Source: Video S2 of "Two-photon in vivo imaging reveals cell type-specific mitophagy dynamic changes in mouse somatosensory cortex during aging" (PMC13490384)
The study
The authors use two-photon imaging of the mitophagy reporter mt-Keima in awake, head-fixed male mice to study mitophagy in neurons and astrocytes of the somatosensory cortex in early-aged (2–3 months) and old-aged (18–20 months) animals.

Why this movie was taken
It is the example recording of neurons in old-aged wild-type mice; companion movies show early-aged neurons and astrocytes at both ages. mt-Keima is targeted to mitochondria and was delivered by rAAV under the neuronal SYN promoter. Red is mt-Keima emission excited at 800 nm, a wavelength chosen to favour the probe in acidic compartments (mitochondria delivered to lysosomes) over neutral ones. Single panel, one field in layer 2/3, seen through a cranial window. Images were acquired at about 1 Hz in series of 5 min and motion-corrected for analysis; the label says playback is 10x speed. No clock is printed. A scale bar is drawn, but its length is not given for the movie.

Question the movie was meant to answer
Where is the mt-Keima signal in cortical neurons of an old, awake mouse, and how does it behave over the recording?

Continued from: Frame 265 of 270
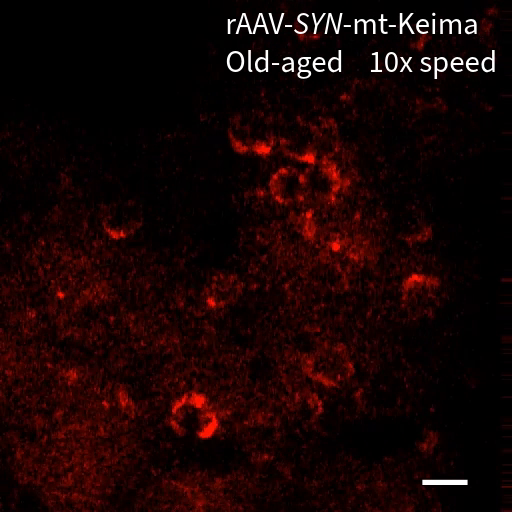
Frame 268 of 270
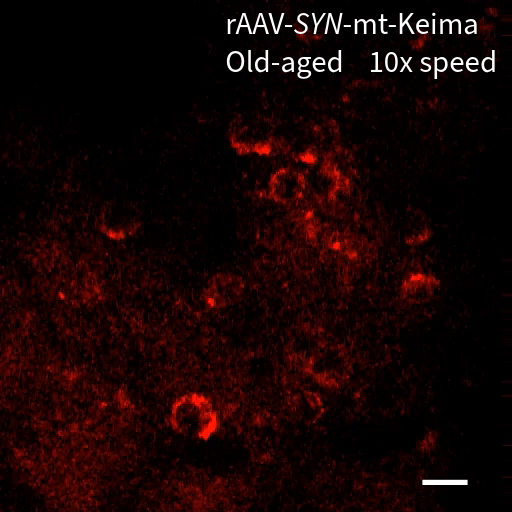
The neurons end almost as they began, with their acid-favoured mt-Keima pool around the nucleus and no visible delivery of mitochondria to lysosomes or clearance. In the final image step, about one second, the brightest soma's top and lateral deposits join along its upper right side, as they did at frames 157, 205 and 217. This again favours one curved perinuclear lysosome cluster, possibly with lipofuscin, cut at different depths, over two separate stores or new fusion.

The central soma keeps a ring above its fixed focus, while the right-hand neuron of the close pair and the larger lower-centre soma lose parts of theirs. A small brain movement explains this better than lysosomal turnover. A second focus becomes clearer beside the bright one below the pair; it has shown at the same site since the first frames, so it is probably a fixed body coming into focus rather than newly acidified material. The isolated punctum remains at its site, without sustained transport.

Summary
Layer 2/3 neurons carry mt-Keima in their mitochondria. Mitophagy delivers worn mitochondria to acidic lysosomes, where Keima resists digestion and 800 nm excitation favours it. Each image is held for three frames, so the 270 frames hold 90 images, about 90 seconds if images were taken near 1 Hz. Throughout, the brightest signal stayed in perinuclear cytoplasm around dark nuclei. I saw no mitochondrion delivered, cleared or carried away.

Thin rims changed within one or two seconds. The strongest change was shared and recurring: around frames 37 (about 0:12), 70 (0:23), 103 (0:34), 154 (0:51) and 208 to 217 (1:09 to 1:12), the deposit below the close pair tended to thicken while the central soma's ring and the right-edge neuron weakened. It relaxed over a few seconds each time, more slowly after frame 217. Small depth shifts of the awake brain are likelier than lysosomal turnover; in other work on awake mice, axial shifts of several micrometres change apparent brightness [PMC7318612]. The brightest soma's lateral deposit varied little. The central soma's edge focus and the isolated punctum kept their sites, although both dimmed at times. These are probably lysosomes holding Keima, but lipofuscin could look the same.

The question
The movie answers this partly. It clearly shows where the brightest signal lies: in somata, as perinuclear rings, crescents and compact deposits, with weaker grainy signal between cells (frames 1, 118 and 268). It also shows that this layout is stable for about a minute and a half: the averaged beginning and end nearly match, while frames 154 and 208 show the same cells probably cut at another depth.

It does not establish that all the signal is lysosomal, because there is no neutral-favouring channel or lysosome marker. Stability over this short time does not give a mitophagy rate: slow turnover or balanced delivery and degradation could look the same. Effects of age require the companion movies and matched measurements.

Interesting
1. The brightest soma keeps its signal on one side, and its top and lateral deposits sometimes join (frames 157, 205, 217 and 268). This could be a lysosome cluster near the centrosome or Golgi. I am fairly sure of the asymmetry and unsure of the cause. Z-stacks with LAMP1, Golgi and centrosome markers would test it.

2. Neighbouring neurons differ greatly: one has a bright, thick pool, others have faint rings (frames 1 and 118), and one beside the brightest soma is seen only now and then (frames 85, 115 and 127). Mitophagic load may vary between cells, but expression and depth could explain it. My confidence is low. Volumetric two-wavelength ratios with an expression control would separate these.

3. A punctum away from any ringed soma keeps its site from frame 1 to frame 268, and a fainter one below the haze beside it recurs at one site too. Each could be a resting lysosome in a neurite or a lipofuscin granule, perhaps in a glial cell, since many glia in old mouse cortex are autofluorescent [PMC10067636]. I am confident they are stationary at this resolution, but not of their identity. Spectral imaging, uninjected old mice and a neurite fill with a lysosome marker would help, as would hours-long tracking.

